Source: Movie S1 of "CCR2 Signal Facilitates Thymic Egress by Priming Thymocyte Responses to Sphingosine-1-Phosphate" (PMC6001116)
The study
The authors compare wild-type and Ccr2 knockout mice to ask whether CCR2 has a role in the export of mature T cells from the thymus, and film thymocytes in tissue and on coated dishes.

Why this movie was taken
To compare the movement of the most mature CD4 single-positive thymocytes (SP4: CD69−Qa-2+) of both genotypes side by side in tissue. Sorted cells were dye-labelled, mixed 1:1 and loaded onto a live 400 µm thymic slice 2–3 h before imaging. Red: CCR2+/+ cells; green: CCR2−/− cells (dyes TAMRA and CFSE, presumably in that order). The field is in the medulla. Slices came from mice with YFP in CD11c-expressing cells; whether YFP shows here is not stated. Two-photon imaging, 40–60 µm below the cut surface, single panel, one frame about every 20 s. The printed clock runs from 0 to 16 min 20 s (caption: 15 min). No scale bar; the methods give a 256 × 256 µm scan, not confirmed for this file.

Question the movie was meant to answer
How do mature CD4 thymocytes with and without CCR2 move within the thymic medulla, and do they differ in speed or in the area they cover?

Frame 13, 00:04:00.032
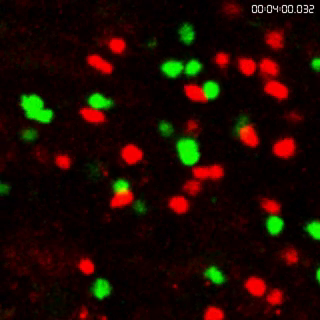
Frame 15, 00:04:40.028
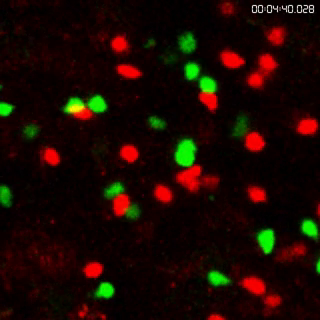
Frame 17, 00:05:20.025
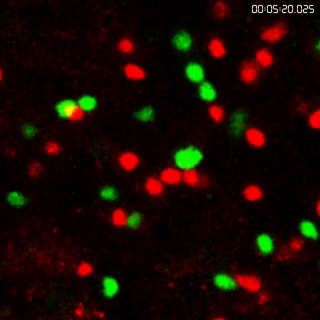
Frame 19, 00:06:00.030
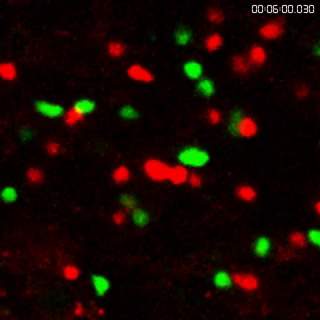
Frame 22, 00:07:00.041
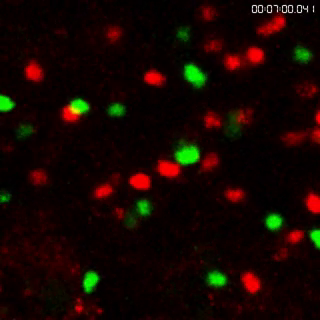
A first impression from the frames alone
A dim, broad 'knockout' profile hardly fades while another equally dim knockout profile nearby disappears. Seen: from about 4:00 to the end this hazy profile keeps nearly the same size and brightness, while most other cells in the same channel dim strongly. There is a rough internal control. At 11:40 the former large central knockout cell, now broad and dim, looks about as bright as this profile; by 14:20 it is almost gone, yet this one is unchanged. Wild-type cells touch or overlap the profile at 4:00, 6:00-8:00, 9:40-10:40 and 15:00-16:20. A similar dim profile sits about one body length away from 0:00 to 3:00, with up to three wild-type cells grouped on it around 2:00-2:40; it may be the same object shifted or a different one. Inference: slow fading points to a different or replenished fluorophore, such as CD11c-YFP in a resident dendritic cell, more than to dilute CFSE in a stalled thymocyte. That would make these wild-type overlaps candidate dendritic-cell visits. It would also mean one 'knockout' track is not a knockout cell and should be left out of the speed comparison.

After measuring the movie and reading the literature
Slow-fading green smudge is probably an ordinary cell
One dim green smudge in a film of mouse thymus tissue fades more slowly than some neighbouring cells but not all of them, and because it loses almost half its light and seems to arrive by a one-cell hop it is more likely a dim or out-of-focus labelled cell than a resident dendritic cell, although the colour test that would settle this cannot be done on the film.

What cannot be done comes first: the film has no emission spectrum, no YFP-negative slice and no depth information, so what this object is made of remains inferred. The question is whether one hazy green object among the transferred knockout thymocytes is a resident dendritic cell, betrayed by its resistance to fading. The slices carried CD11c-driven YFP, so the idea is reasonable.

The object is real. From frame 12 to 50 it follows tissue drift within about 4 px rms. After 7:40 it fades slowly, at -0.016/min. Paired with seven other green tracks in frames free of red overlap, it is clearly slower than two, clearly faster than one, and unresolved for four. The best-matched control, a near-stationary cell, does fade faster, which favours the first reader. But the object is not constant: it loses 46% of its signal between frames 14-17 and 48-50, mostly in a step before frame 25, and its outline changes.

The comparison that made it look special is a central cell that vanished. It drops at 0.34/min, then 0.64/min, while broadening. That looks like a cell leaving the imaged depth (inference), so it is a poor bleaching standard. One fixed green haze at lower left fades from 8.1 to 1.3, so staying put does not by itself protect signal.

The object also seems to arrive. For ten frames its later site is almost empty while a dim spot lies one cell diameter away; as that spot goes, the object appears. The 15.5-px shift is ordinary among 19 green tracks, and three other tracks barely move, so the field did not jump. A labelled cell that hopped and stalled fits best. Against this, signal about doubles across the hop, so a depth change, a second cell or a motile dendritic cell is possible. The paper describes a dense YFP+ medulla, yet registered medians show no such static population.

Wild-type overlaps are genuine pixels in 15 of 39 frames, but only three episodes. Against density-matched spots they rank at the 64th percentile overall and the 87th in frames 12-32: no preference is shown, though one is not excluded.

The two other movies opened lack tissue and reporter; they show only that dim CFSE cells are ordinary. In the figure and passages read, the paper does not report this object. Contact studies in CD11c-EYFP slices with separable dyes exist (PMC6525199). Verdict: a dim or defocused labelled thymocyte, about 65%; the YFP reading, about 20%, would concern one track at most in this movie.

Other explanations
1) CD11c-YFP dendritic cell, about 20%. For: slices were CD11C-Cre x ROSA26-EYFP, sessile after frame 12, slow late fade against #93 and #66, early overlaps at the 87th percentile. Against: later site nearly empty for ten frames, 46% loss, and no population of static branched green cells in registered medians although the paper describes a high density of YFP+ cells in the medulla. A motile dendritic cell is not excluded.
2) Autofluorescent macrophage, debris or dying cell, about 10%. For: broad and immobile later. Against: no consistent red component (0-8 in most overlap-free frames); arrives mid-movie. A static green haze at bottom left fades from 8.1 to 1.3, one case in which a fixed structure did not resist fading; its own identity is unknown.
3) Focus or tissue shift bringing a fixed object into view, about 5%. For: it brightens and widens as it appears. Against: 3 other green tracks shift by 2.4 px or less in frames 9-12 and frame-to-frame correlation shows no isolated break. A local depth change cannot be ruled out.
4) Red bleed-through: rejected; bright red cells give only compression speckle in green.

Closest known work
Nearest opened: PMC6525199 (passages), two-photon imaging of SP thymocytes in CD11c-EYFP thymic slices with contacts to EYFP+ dendritic cells scored. Same: tissue, reporter idea, contact question. Differs: thymocyte dyes are CMTPX and Indo-1, so the reporter is not confused with CFSE; in the passages read no fading argument is made. Left as new here: nothing beyond a caution about one possible track.
PMC6053179 (passages opened): Ccr8+/+ and Ccr8-/- CD4SP cells side by side in pCX-EGFP slices, dyes switched; same design, other receptor, no dendritic-cell reporter.
Search results only, not opened: PMC10325719 (CCR4/CCR7, two-photon); PMC5872006 and PMC3397991 (chemokine or CCR2-dependent recruitment of thymic antigen-presenting cells).

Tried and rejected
Red-to-green bleed-through: rejected. Red/green ratio to tell YFP from CFSE: uninformative, profile red is near zero like other green cells. Aperture dependence: four radii, always slow but not alone. Red overlap as cause of the late slow fade or of the step loss: overlap-free frames give the same picture. Whole-field shift as cause of the arrival: rejected. Automated decay distribution in Movie 1 with the dish-movie tracker gave one track only and was discarded; dish decay rates (median -0.005 and -0.003/min) are slower than Movie 1 but use different optics. First dish-intensity script failed, corrected. Saturated frames were dropped, so early bright cells cannot serve as decay controls.

